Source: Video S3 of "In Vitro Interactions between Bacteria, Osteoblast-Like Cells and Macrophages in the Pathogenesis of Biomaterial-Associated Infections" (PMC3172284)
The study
The authors model contamination of an implant during surgery. Bacteria are first attached to a poly(methylmethacrylate) (PMMA) surface in a parallel plate flow chamber at 37°C, then mammalian cells are added, and all are kept under slow flow. Different bacterial species are compared, with and without macrophages.

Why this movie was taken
It is the Staphylococcus aureus ATCC 12600 case with macrophages. Bacteria were attached to about 1000 per square cm; human U2OS osteoblast-like cells and murine J774A.1 macrophages were then added together, left 1.5 h without flow, and perfused with medium (shear rate 0.14 1/s) for 24 h. Single panel, phase contrast, with no fluorescent marker, so cell types are not colour-coded. Images were taken every 2 min; the movie may not show all of them. The file opens with a title card; a clock in minutes is printed, reaching 1440 min. Whether its zero is the start of flow is not stated. Printed scale bar 20 µm.

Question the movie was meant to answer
How do the bacteria, U2OS cells and macrophages on a shared surface behave over 24 h?

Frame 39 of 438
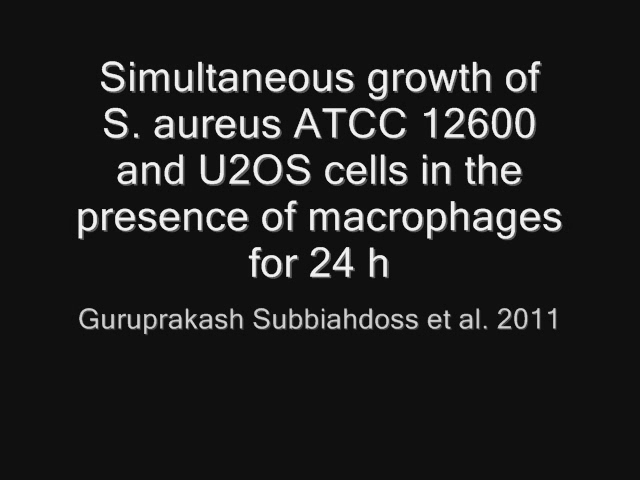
Three kinds of cell are about to compete for one PMMA surface, as they might on an implant contaminated during surgery. *Staphylococcus aureus* got there first: sparse cocci of about 1 µm, which in rich medium at 37°C can divide roughly every half hour to an hour, build biofilm, and secrete toxins that lyse host cells. U2OS osteoblast-like cells stand in for the bone tissue that should integrate the implant; they attach through integrins to adsorbed serum proteins, spread by pushing out actin-rich lamellipodia, and divide about once a day. J774A.1 macrophages crawl, bind bacteria through scavenger and opsonin receptors, and engulf them into phagosomes that acidify and fuse with lysosomes. *S. aureus* resists this killing and, in other work, can survive inside phagocytes and later escape.

The experiment therefore asks whether macrophages can clear the bacteria quickly enough for the U2OS cells to hold the surface, or whether bacterial growth and toxins win. The very slow flow brings nutrients and probably dilutes secreted products, with little force to detach cells.

This frame is only the title card, so no cell's state can be judged yet. By protocol, the mammalian cells have had 1.5 h to settle before perfusion, so early spreading is expected but not yet seen.

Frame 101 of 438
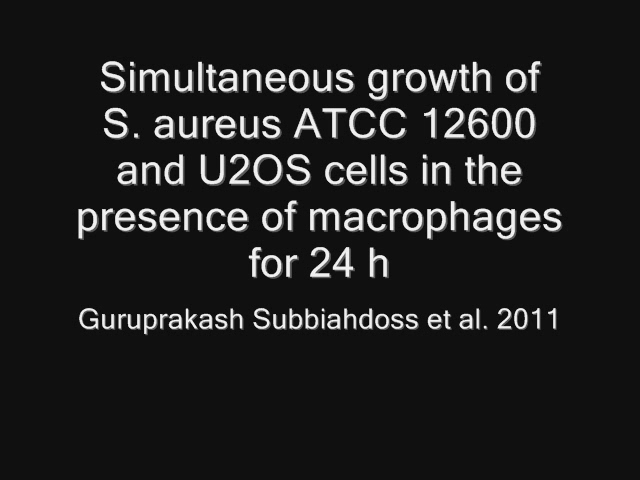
The bacteria, U2OS cells and macrophages are still out of view: the title card fills this whole interval, so no biological time has been shown and nothing can be said yet about spreading, phagocytosis or bacterial growth.

What the first image of the cells can settle is the starting balance. At about 1000 bacteria per square cm, a field a few hundred micrometres across would hold on average only about one coccus, or none. Each mammalian cell would therefore probably meet few bacteria at first, and macrophages would have to find them by crawling, or by chance contact during settling. A coccus that is missed matters, because with a doubling time of 30 to 60 minutes it could, in principle, found a large colony well before U2OS cells complete one division.

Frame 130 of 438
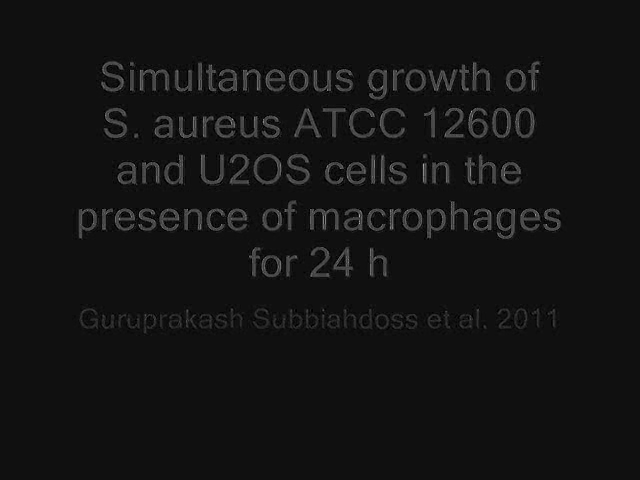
The bacteria, U2OS cells and macrophages have still not been shown: the title card is only fading out, so this interval carries no biological time and says nothing about any cell's state.

When the cells appear, telling them apart will depend on shape and behaviour, since nothing is labelled. In other cultures, U2OS cells spread into broad, flat, thin-edged cells that look dark and low in contrast under phase, whereas J774A.1 macrophages tend to stay smaller, rounder and brighter, and change shape and position faster. Early on this guide is weak, because any cell that has not yet spread is round and bright, as is a cell in mitosis or one that is dying. Identity will therefore be safer to judge from how a cell behaves over hours than from a single image. Single cocci, near 1 µm, may be hard to distinguish from granules or debris until they multiply into clusters.

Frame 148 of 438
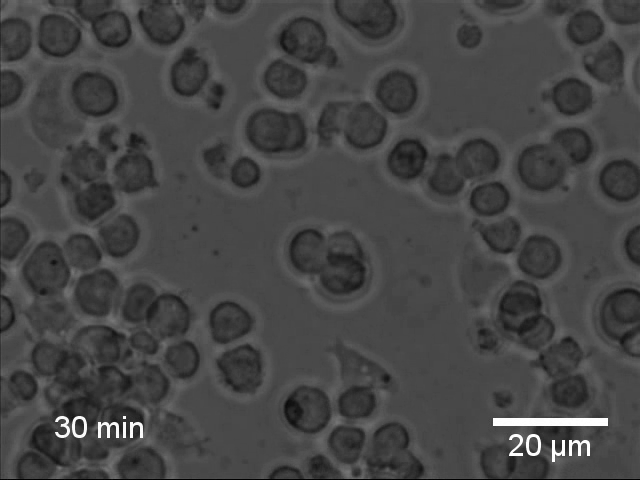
The mammalian cells are attached but mostly still rounded, and over the first 30 min of the clock a minority begin to spread. Near the centre a round cell gains a ragged flat flap. A small triangular cell lower down flattens into a wider, paler sheet, and thin veils beside other cells become easier to see. This probably reflects actin pushing membrane outward while integrins grip adsorbed protein.

Cells in contact also rearrange: the central trio shifts, and a cell to its right now overlaps its neighbour, showing curved internal borders. That could be stacking or engulfment; one such view cannot decide. Either cell line could make these movements. By the scale bar most cells measure only 7–9 µm, small for both lines, so size is little help.

A few 1 µm dots on the open surface could be cocci or debris; the clearest stays single, and no bacterial cluster is visible. This field, about 110 µm wide, should hold only about 0.1 bacterium on average.

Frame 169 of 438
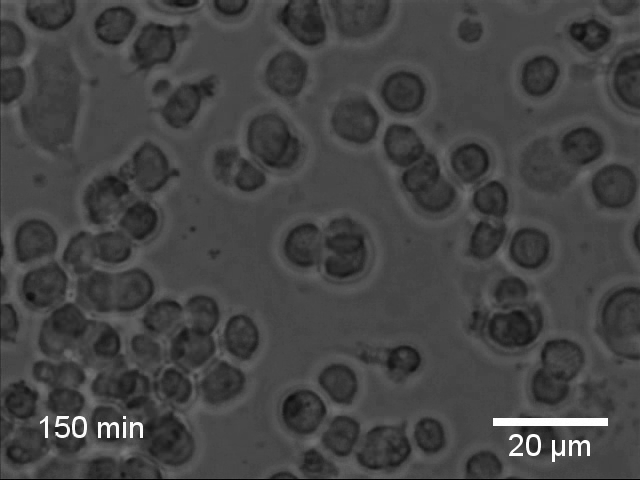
The adherent cells are dividing into slow spreaders and fast movers, while most stay round. Near the upper left, the pale veil has widened into a sheet about 20 µm long; its round neighbour is no longer on it, so they were probably separate cells. This steady flattening fits a U2OS cell. The triangular cell instead elongates, then by 150 min draws into a small round body with a thin tail, probably by actomyosin contraction behind a retracting edge; this suits a crawling macrophage better, but is not proof. On the right, another cell flattens and pales; swelling or lysis could look similar.

Clustered cells reshuffle between successive 30-min views, too coarsely sampled to follow individual contacts. The overlapping cells' internal borders shift repeatedly, without a clear engulfment.

One faint dot on the open surface now forms a small clump of perhaps two or three. Staying in place, it could be a dividing coccus, though debris remains possible. No cell has contacted it.

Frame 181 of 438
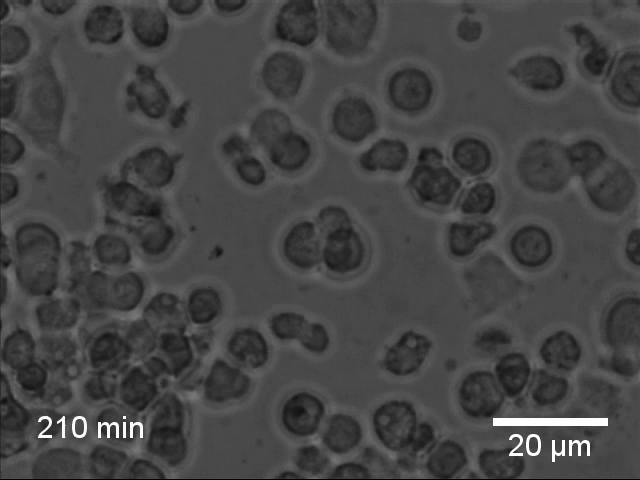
The clump on the open surface is now the strongest candidate for growing *S. aureus*. It goes from a faint trio at 150 min to a darker, denser cluster at 210 min while staying in place, as attached daughter cocci would. Since the clock began, when it was one dot, its total darkness has risen about eight- to tenfold, roughly one doubling every 65–70 min, whereas its neighbouring dot stays single and unchanged. No mammalian cell touches it in these views, so it has probably escaped phagocytosis so far, though gathered debris is not excluded.

The tailed cell fans out into a ragged triangle, then rounds up again at nearly the same spot. My earlier reading of it as crawling was too strong: it mainly cycles between protrusion and contraction. At upper right, a ragged cell presses against a round one and then separates, leaving it teardrop-shaped.

The likely U2OS sheet narrows into a tapered shape, perhaps polarising. Right of centre, a thin veil that has been there since the first image comes into clear view as the darker cells below it move off; it could be a spreading cell or a lysed remnant. The pale round cell at right keeps its outline, which weakens the case for lysis there.

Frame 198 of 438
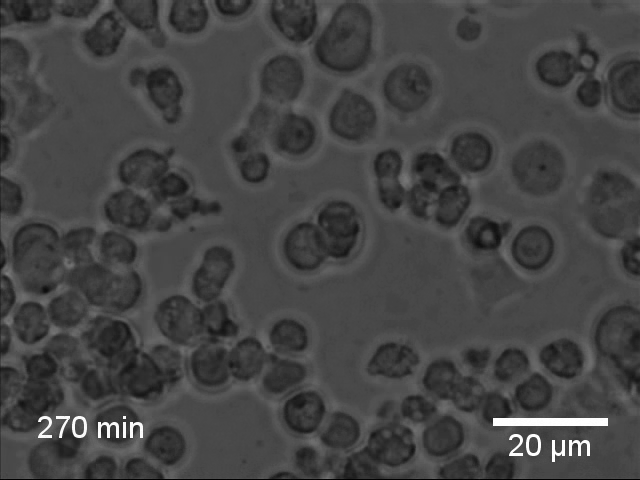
A mammalian cell has probably found and engulfed the suspected *S. aureus* clump. At 240 min the round cell just below it has moved up and sends a ragged protrusion over the exact spot. By 270 min that cell is a smooth, two-lobed body, and the clump is no longer visible. Reaching out, covering a particle and rounding up fits an actin-driven phagocytic cup, and makes this cell a good macrophage candidate. Neither uptake nor identity is proven, because the clump could be hidden beneath the cell or dislodged, and the 30-min views miss the moment of contact. Disappearance also does not show killing. The clump's single neighbour is still there at 270 min, and no other growing cluster is evident.

The likely U2OS sheet at upper left has become ragged, then faint and broken in outline, so my suggestion of polarisation looks weak; retraction or damage is likelier. The thin patch right of centre persists without enlarging.

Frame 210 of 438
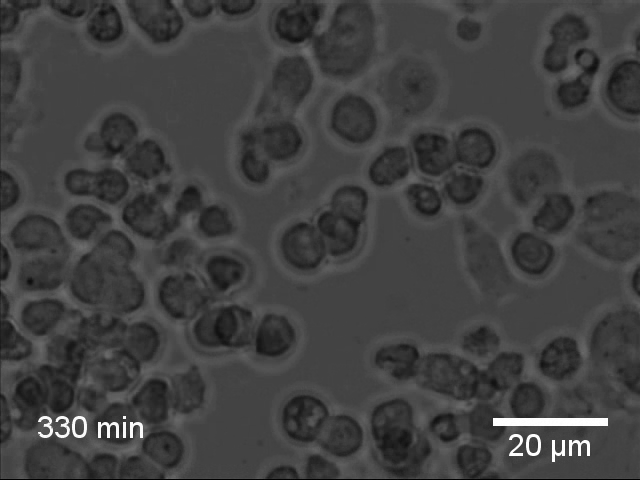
Some cells are now committing to the surface while others keep moving over it. The thin patch right of centre has become a tapered, well-outlined sheet about 15 µm long, after the dark cell above it moved off to join a round neighbour by 300 min. Active extension fits better than my earlier alternative of a lysed remnant, and makes this a good U2OS candidate, probably with actin-driven edges held by integrin adhesions. The pale cell at the right edge also broadens, and a round cell above centre fades and loses its crisp rim; flattening or loss of contents could explain the latter.

The smaller, darker cells keep reshuffling, and the tight group right of centre loosens into distinct neighbours, as motile macrophages might. At left, smooth cells form one lobed outline, more likely by overlap than fusion.

The suspected phagocyte cannot be followed reliably across 30-min views. No bacterial cluster is evident on the open surface, consistent with uptake or displacement but not evidence of killing.

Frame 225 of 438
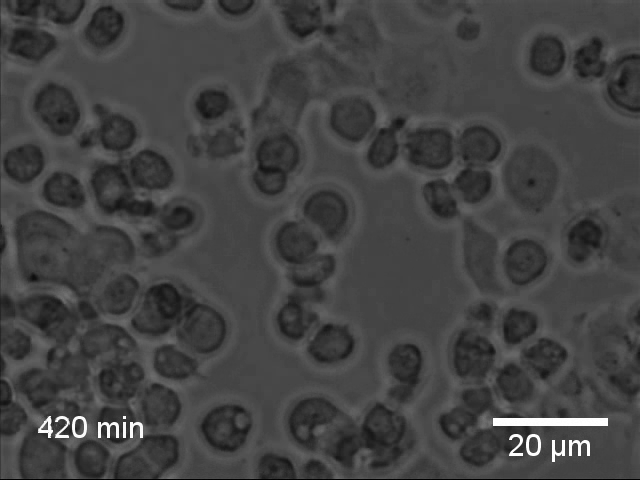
Several cells are now giving up their round shape for broad contact with the surface. At the top centre, the large oval cell, the elongated cell below it and the pale round cell beside them keep readable outlines at 360 min, then flatten into very thin, adjoining veils by 420 min. Spreading U2OS cells would do this as actin-driven edges advance and adhesions mature, but lysis could also leave faint ghosts; later movement or division of these cells would decide. The tapered U2OS candidate holds its place with only small edge changes.

At left, the lobed mass opens into a sheet about 20 µm across while a distinct round cell emerges from its lower side, supporting overlap over fusion.

Small dark cells keep relocating, one onto the pale sheet at right, as macrophages might. Two cells near the bottom carry bright vacuoles, possibly macropinosomes or phagosomes, though no bacteria are visible inside. No bacterial cluster has appeared on open surface.

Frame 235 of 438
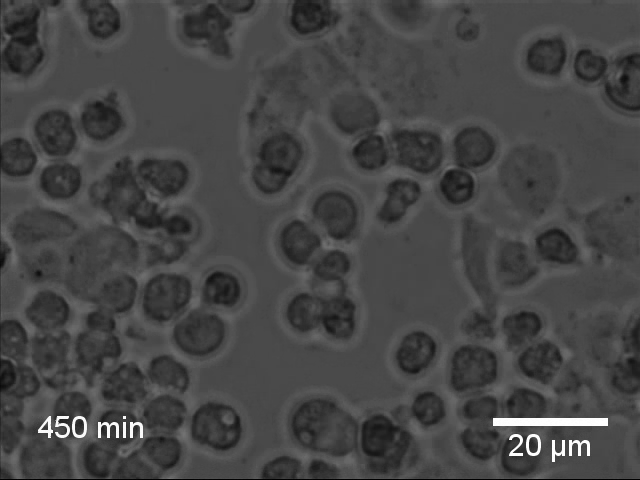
The flattened cells are now diverging. The tapered U2OS candidate draws into a narrow, curved spindle with a long tail, probably by contraction between its remaining adhesions. The round cell beside it loses its smooth rim and flattens. At left, the broad sheet resolves into overlapping thin bodies, one now lens-shaped, so it was more than one cell.

Top centre points the other way: the veils turn granular and frayed instead of forming clean advancing edges, and the round cell below them pales and loses its bright rim. Lysis or detachment now seems at least as likely as the U2OS spreading I favoured earlier, though very thin lamellae remain possible.

The small dark cells stay active, as macrophages might. One leaves the pale sheet at right, and a ragged cell at upper right rounds up, while a smooth cell in the left cluster becomes ragged, by ruffling or death-related blebbing. A large cell near the bottom loses its brightest vacuole, so that compartment is transient. No bacterial cluster is evident to explain any damage.

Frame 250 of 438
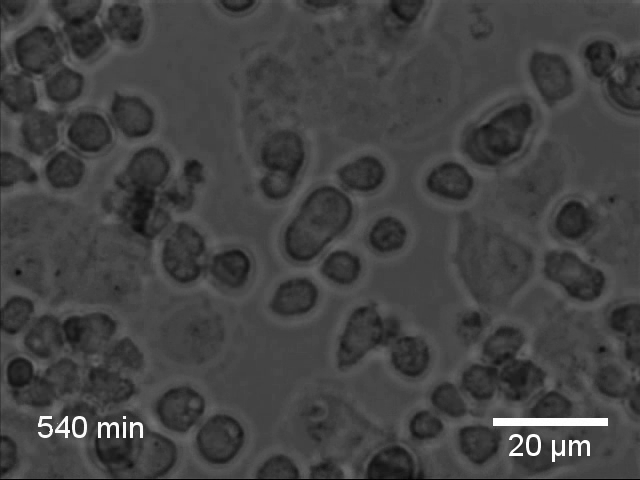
Adhesion by the tapered U2OS candidate now looks active. By 480 min the narrow spindle and the paler body beside it appear as one broad tapered sheet, which keeps its shape to 540 min. This reopens my reading of contraction last time: they were probably parts of one cell, or the cell re-spread over its neighbour.

The round cell at lower left loses its rim by 480 min, becomes a faint disc with a granular centre by 510 min and fades further, while the large cell near the bottom also flattens. A thin skirt around a nucleus would fit spreading, but lysis remains possible. At left, the overlapping bodies thin into one apparently continuous sheet.

Rounder cells keep moving. Two central cells press together, then share one smooth outline at 540 min, through overlap or possibly fusion. A dark body inside an oval cell at upper right suggests engulfment or stacking; dark fragments above the left sheet may be a dying cell. No growing bacterial cluster is evident.

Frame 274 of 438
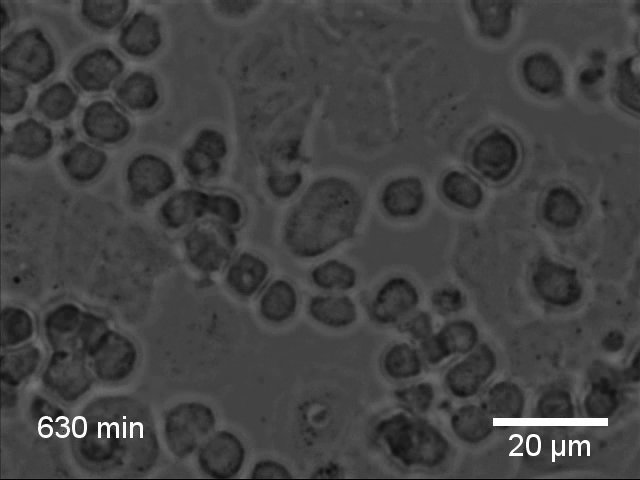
The U2OS candidates are claiming more surface as thin sheets, while the smaller cells stay round and mobile around them. At top centre the frayed veils have gained narrow ridges and sharper borders by 600–630 min. Living, overlapping lamellae or retraction fibres would look like this, so I now lean back toward spreading over lysis. The tapered candidate loses its outline as its pale territory broadens, probably by thinning further.

The large two-lobed central cell widens, pales and loses its bright rim, as a cell flattening onto new adhesions would; it now behaves as one body, though fusion is unproven. The faint disc at lower left thins until only granules remain, leaving lysis or extreme spreading possible.

The ragged cells at left round up into a compact cluster, so their roughness was probably ruffling rather than terminal blebbing. The paired cells below the central cell resemble division products but apparently came together as two. No growing bacterial cluster is evident.

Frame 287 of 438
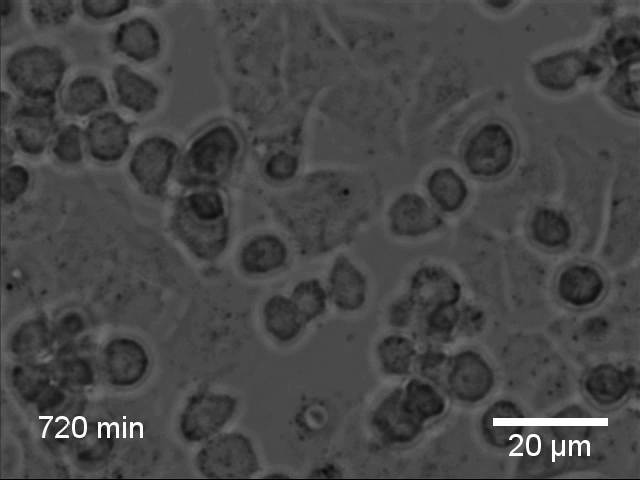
The large central cell gives up its remaining height over this interval. It keeps a clear oval border at 660 min, loses it by 690, and by 720 is a thin, granular sheet with an uneven edge, much like the earlier veils. A U2OS cell spreading on actin-driven lamellipodia would do this, though the frayed edge keeps lysis possible. The veils at right persist and show longer ridges, which favours attached, overlapping cells.

The smaller cells, probably macrophages, now interact more closely with each other and with debris. Left of centre, a small round cell sits against a larger one at 690 min; by 720 a dark body lies inside the larger outline, and a similar pair lies just above. This suggests engulfment, perhaps of dying cells, but stacking looks the same. At upper right, a round cell elongates toward dark fragments and touches them, as a scavenging macrophage might.

Still no growing bacterial cluster is evident; scattered 1 µm granules on the sheets could be vesicles, debris or cocci.

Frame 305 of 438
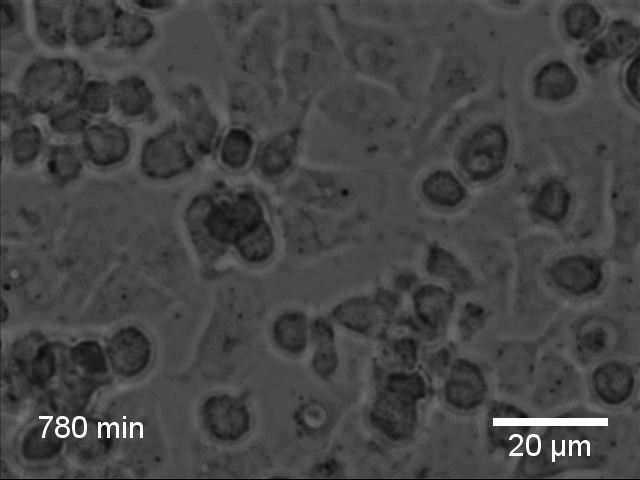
The smaller, motile cells, probably macrophages, are gathering on one another while the thin sheets beneath hold their ground. Left of centre, the two "cell within a cell" pairs come apart by 750 min, and by 780 a compact, bright-rimmed cell stands alone above. Since the bodies separate, my suggestion of engulfment there was probably wrong and stacking fits better. The pale lower cell now carries a dark, knobbly mass with a round cell against its side, as if several neighbours had climbed onto it. Macrophages crowding a dying cell would look like this, but so would simple aggregation.

At upper right the elongated cell rounds up and leaves the dark fragments, so that contact was brief. Near the centre, cells of the small chain shift toward the ragged cluster to their right.

The sheets at left develop sharper ridges and borders, again favouring attached, overlapping cells, probably U2OS, over lysed remains. The dark dot on the central sheet stays single, and no bacterial cluster is evident.

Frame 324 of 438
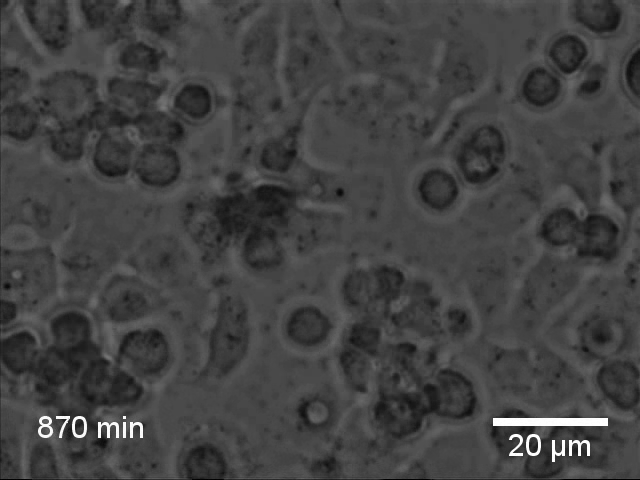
The thin sheets beneath the motile cells now give their best evidence of being alive. In the lower left, a faint veil draws in over 90 min and thickens into a well-outlined, spindle-shaped cell. It lies exactly where the round cell thinned to a disc and then to bare granules after 480 min, and the same granules sit inside the new outline, so that cell had spread to near invisibility and not lysed. A second outline with a granular centre also sharpens just above it. A lysed ghost could not readily rebuild an edge like that, so contraction by attached U2OS cells is likely, at least for these two.

The pale cell left of centre loses its smooth rim by 810 min and becomes a flat, granular patch under the dark mass, with one round cell still against it. Rapid spreading or collapse after death could both explain this.

The smaller cells, probably macrophages, keep aggregating. The chain beside that patch withdraws into the upper-left cluster, two cells at right meet, and the central cluster compacts, then turns more ragged and granular by 870 min, perhaps ruffling or dying. The dark dot stays single, so bacterial growth still cannot be seen to drive any of this.

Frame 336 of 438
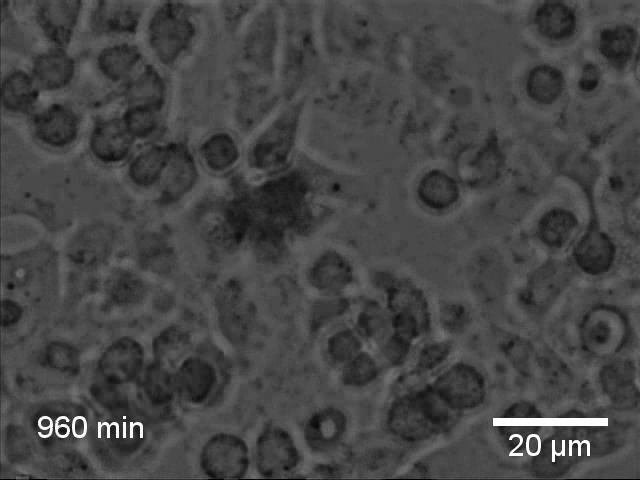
The dark mass left of centre now looks like a possible *S. aureus* colony. It stays in place while filling in from separate dark streaks to a dense, granular patch about 14 µm across with a fuzzy edge, and the round cell against its lower side is lost from view by 960 min. Dividing cocci piling up on or inside a dying cell would do this, so my earlier reading of crowding macrophages is weaker; compacted debris remains possible, since single cocci are not resolved.

Beside it, the small tailed cell broadens into a well-outlined wedge, still actively shaping its edge. Between 900 and 930 min the vacuolated oval cell at upper right loses its rim and then turns ragged, either collapsing or flattening. The lower-left spindle flattens over the same half hour, probably re-spreading.

The smaller cells, probably macrophages, keep reshuffling. The central cluster turns spiky, then resolves into distinct round bodies, which favours ruffling for at least some of them. None visibly clears the mass.

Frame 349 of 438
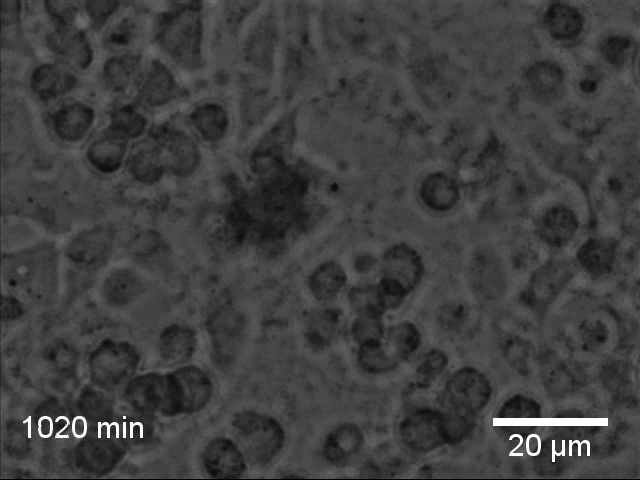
The suspected *S. aureus* colony holds its place and widens only slightly over this hour. Its dense patch stays about 14–15 µm across and gains roughly 10–20% in area. That is slow but does not rule out growth: in the companion movie without macrophages, an unmistakable *S. aureus* colony of this size gains about 20–35% in area per hour, probably because many daughter cocci pile upward. Compacted cell debris stays plausible. The wedge-shaped cell beside it loses its sharp edges, and its rounded base now abuts the mass. It may be thinning, being damaged or probing the mass, but no uptake is visible.

The smaller cells, probably macrophages, still rearrange but are slowing: a typical shift is now about 1 µm or less per half hour, against roughly 2 µm over most of the day. The round cell nearest the mass moves away and joins the upper-left cluster, while the tight central rosette loosens by 990 min into a chain of overlapping bodies, as weak, reversible contacts would allow. None converges on the mass.

At right, the tailed round cell becomes angular by 1020 min, and the neighbouring cell's bright vacuole disappears, leaving a granular body within a thin outline. Flattening or death could explain that change; overall contrast also falls, so paling alone is weak evidence.

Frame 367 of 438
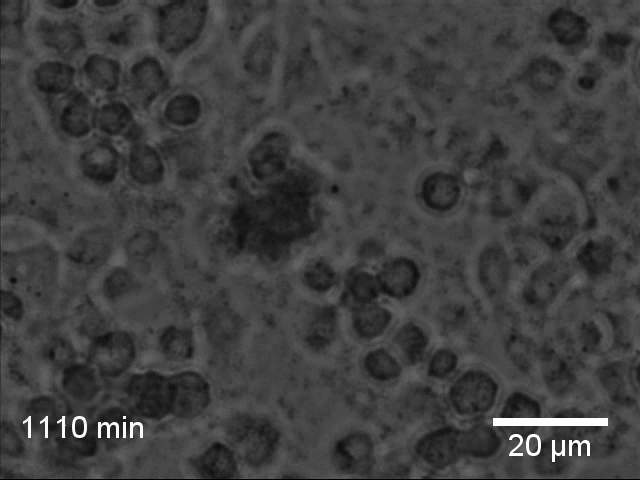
The mammalian cells are letting go of one another and rounding up, while the suspected *S. aureus* colony holds its ground. The wedge-shaped cell beside the mass has pulled in its tip by 1080 min and become a bright-rimmed oval with dark internal bodies, still touching the mass at 1110. That contraction shows it was not simply thinning or being lysed. The internal bodies could be phagosomes, as in a feeding macrophage, but an overlapping cell or stressed organelles would look similar.

The upper-left cluster and central chain open into separate, smooth round cells, and the large spiky central cell smooths too, so its spikes were probably ruffles. One pale cell in the cluster fades to a faint patch, by flattening or death. Nearly all this is complete by 1080 min. The view labelled 1050 repeats the 1020 image, so these changes may have taken up to an hour and cannot be timed more finely.

The mass becomes denser and about 1 µm wider, compatible with slow or upward bacterial growth, but also with compacting debris. Nothing is visibly clearing it.

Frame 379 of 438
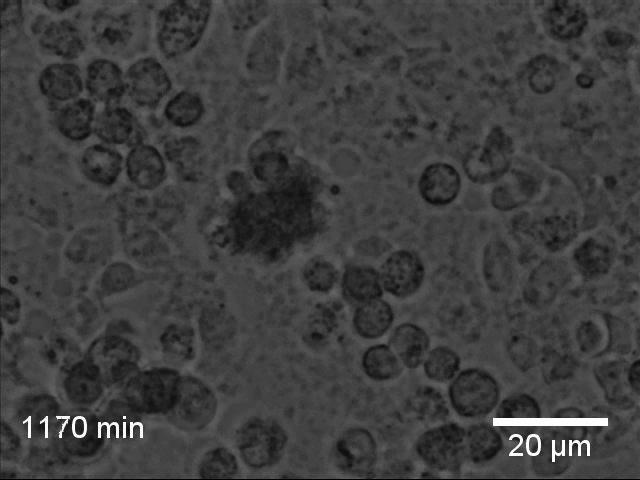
The small round cells, probably macrophages, have now lost most of their motility, continuing a slowdown that began well before this interval. Most keep their places and neighbours from 1110 to 1170 min, with a typical shift of only about 1 µm in the hour. The view labelled 1140 repeats the 1110 image, so the change can't be timed more finely. Angular cells in the central chain become smooth and round, several look slightly larger, and one at lower left swells and pales. Several other cells, beside the upper-left cluster and the central chain, already appear as speckled bodies without a clear rim. Weakened cortical tension and failing ion control would do this, perhaps through bacterial toxins or nutrient depletion, although sharper focus at 1170 exaggerates rims and granules.

The cell touching the suspected *S. aureus* mass now shows a pale dome over a distinct round body, with a small round body beside it. Blebbing or overlap fits better than the phagosomes I suggested earlier. Faint, smooth discs elsewhere could also be blebs shed by injured cells.

The mass itself hardly widens, so bacterial growth remains unproven, and no cell visibly clears it.

